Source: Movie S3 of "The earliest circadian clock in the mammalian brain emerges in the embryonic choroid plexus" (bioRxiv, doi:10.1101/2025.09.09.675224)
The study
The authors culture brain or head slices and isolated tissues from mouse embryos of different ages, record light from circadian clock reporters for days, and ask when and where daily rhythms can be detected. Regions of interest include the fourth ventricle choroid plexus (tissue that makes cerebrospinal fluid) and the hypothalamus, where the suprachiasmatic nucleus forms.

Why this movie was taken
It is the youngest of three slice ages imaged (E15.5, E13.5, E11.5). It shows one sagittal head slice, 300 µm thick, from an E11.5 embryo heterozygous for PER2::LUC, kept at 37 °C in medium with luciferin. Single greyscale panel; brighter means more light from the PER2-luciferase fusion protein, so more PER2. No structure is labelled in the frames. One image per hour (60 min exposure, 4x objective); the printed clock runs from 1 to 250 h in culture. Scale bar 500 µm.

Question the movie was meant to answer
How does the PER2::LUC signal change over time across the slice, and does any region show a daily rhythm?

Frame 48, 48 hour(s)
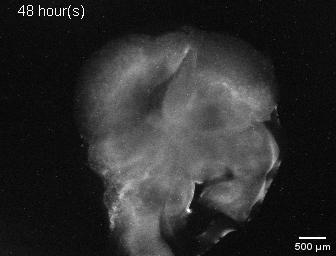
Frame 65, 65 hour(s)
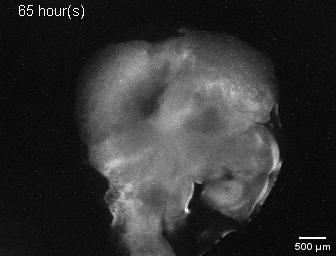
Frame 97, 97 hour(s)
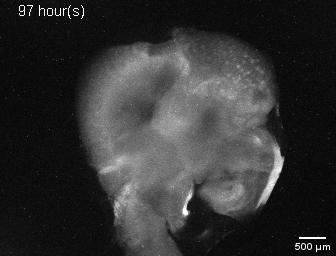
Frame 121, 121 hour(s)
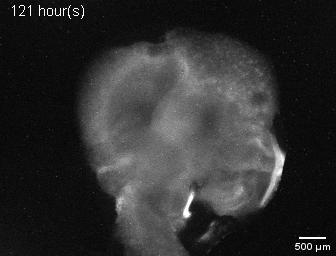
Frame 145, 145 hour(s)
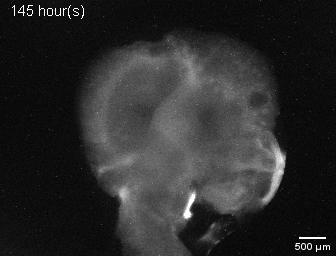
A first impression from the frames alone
A weak daily ripple in speckle contrast of the presumed choroid plexus region without a tissue-wide rhythm. Seen, per the earlier notes: total light here varies only 1-2% around trend after 40 h. The contrast of the speckles rises and falls at about 25 h, with highs near 55, 81 and 105 h, more regularly than elsewhere in the slice. Inference: a minority of cells may start cycling while most neighbours only make PER2, so the rhythm would appear in spatial variance before it appears in the mean. The tissue contracts throughout, so folding or chance is a serious alternative at about 2% amplitude.

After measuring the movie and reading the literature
Unexplained daily graininess ripple beside the embryonic hindbrain
In one cultured head slice from an 11.5-day mouse embryo, the graininess of a small area beside the hindbrain rises and falls by 1-2% roughly once a day for about five days, but its cause is unknown and it is not evidence that a few cells start their clocks before the tissue does.

This is one slice, with no sibling E11.5 movie and no clock-null tissue, so the two deciding tests could not be run. A third test, whether folding sets the timing, came out against my first explanation.

The roof margin of the hindbrain, where the fourth ventricle choroid plexus will form, is bright and grainy, and folds into a dense spot over five days. The first reader proposed that its graininess cycles daily while its light does not, as if a few cells had started their clocks.

A ripple is there. In a box around this area, fine contrast peaks near 61, 81, 104-114, 130 and 155 h, by 1-2%. None of 150 non-overlapping boxes elsewhere matches it, and 12 of 12 adjusted boxes keep it. It survives spike removal.

It is not a clean daily rhythm. The named 55 h peak is usually a trough. Its period is 22 h in the first half and 27.5 h in the second, and parts of the box peak up to six hours apart. It is missing from the paper's own 4VCP box, a median-based contrast and a box widened by 40 px. One percent of pixels carries a third of it.

Its cause is unknown. Folding was the obvious candidate, but tracked tuft area does not follow the ripple (r -0.13, p 0.60), and tracking worsens late. Irregular changes in sharpness plus chance remain my preferred account only by elimination.

The cellular reading is not supported. Of ten bright speckles followed for 60 h or more, one had strong circadian power and phases were scattered; the same method found 28 of 37 in isolated E13.5 choroid plexus. The test is limited: a 3% swing in the brightest 1% of pixels would be enough to make the ripple and would escape it.

The proposed order is also contradicted. Mean light in roof boxes shows an early damped wave at about 34, 57 and 83 h, although hindbrain shows related slow waves and a recovering baseline can imitate damped cycles. Fig. 1Ed shows a similar small early wave. In the paper's isolated E11.5 tissue, single-cell sites are most synchronous in the first two days and drift apart later (Figs 3, S6). In 0 of 3 other movies does contrast cycle without the mean.

What is left as new is a site-specific, unexplained contrast ripple in one slice. Sibling slices and Bmal1-null roof imaged at cell resolution would decide it.

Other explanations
1. A minority of bright cells cycles and shows in contrast first (about 10%). For: site-specific ripple; only about a 3% swing in the brightest 1% of pixels is needed, adding under 0.1% to the mean (5% swing adds 3.5% to contrast, 0.1% to the mean). Against: 1 of 10 speckles followed for 60 h or more has circadian power above 0.3, phase coherence 0.34, versus 28 of 37 and 0.66 in the isolated E13.5 control. That test would miss a 3% swing (median fitted amplitude 2.4%), so it does not exclude this. A random 5-10% minority large enough for the ripple (20% swing) would move the mean 1.3-2.3%; observed 0.35%. Tracked tuft sites with power above 0.3 fall from 13.5% (frames 41-112) to 5.9% (89-160), though the ripple fit is best late. The mean rhythm comes first, not the contrast.
2. Damped tissue rhythm leaking into contrast (about 15%). For: mean wave 34/57/83 h. Against: contrast and mean uncorrelated when tracked (r 0.04); contrast low at the 55-58 h mean peak.
3. Daily camera or room disturbance (about 10%). For: some troughs near 72, 95, 120, 144 h. Against: not elsewhere in the slice; survives spike removal. No temperature log to test.

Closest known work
Nearest: source preprint 10.1101/2025.09.09.675224 (opened). Same tissue, age and reporter; weak, poorly synchronised single-cell rhythms in isolated E11.5 4VCP. Left over here: only a contrast ripple in one intact slice after day 2, cause unknown.
PMC12724711 (opened, passages): cites about 10% of fetal SCN cells rhythmic a day before near-complete synchrony. Same minority-first idea; different tissue, direct cell measure.
PMC11131265 (opened, passages): adult choroid plexus cell-sized PER2 sites, loss of rhythm versus desynchrony; adult, SCN lesion.
PMC2844431, PMC3315561 (not opened; search abstracts only): embryonic clock gene expression; noisy single fibroblast rhythms.

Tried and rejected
My first account, that the ripple is timed by folding of one tuft: rejected as stated, since area and its rate do not predict contrast and R2 stays 0.57 with a fixed tuft mask. Total coefficient of variation and unnormalised contrast: no daily series with a 55 h peak. Three detrending methods moved or removed peaks. Whole-slice drift: rejected. Optical flow: usable until the tuft collapses, poor after. Speckle counts and heights: irregular peaks. 2x2-pixel circadian power: 5-24% of sites above 0.3 in three 4VCP boxes in frames 29-100 and 1-3% in 89-160, versus 28% in E13.5 slice 4VCP and 62% isolated. Late record 161-240 h: 25 h fit R2 0.49 without detrending, no null run. Limits: 8-bit compressed movie, about 17 micrometres per pixel.

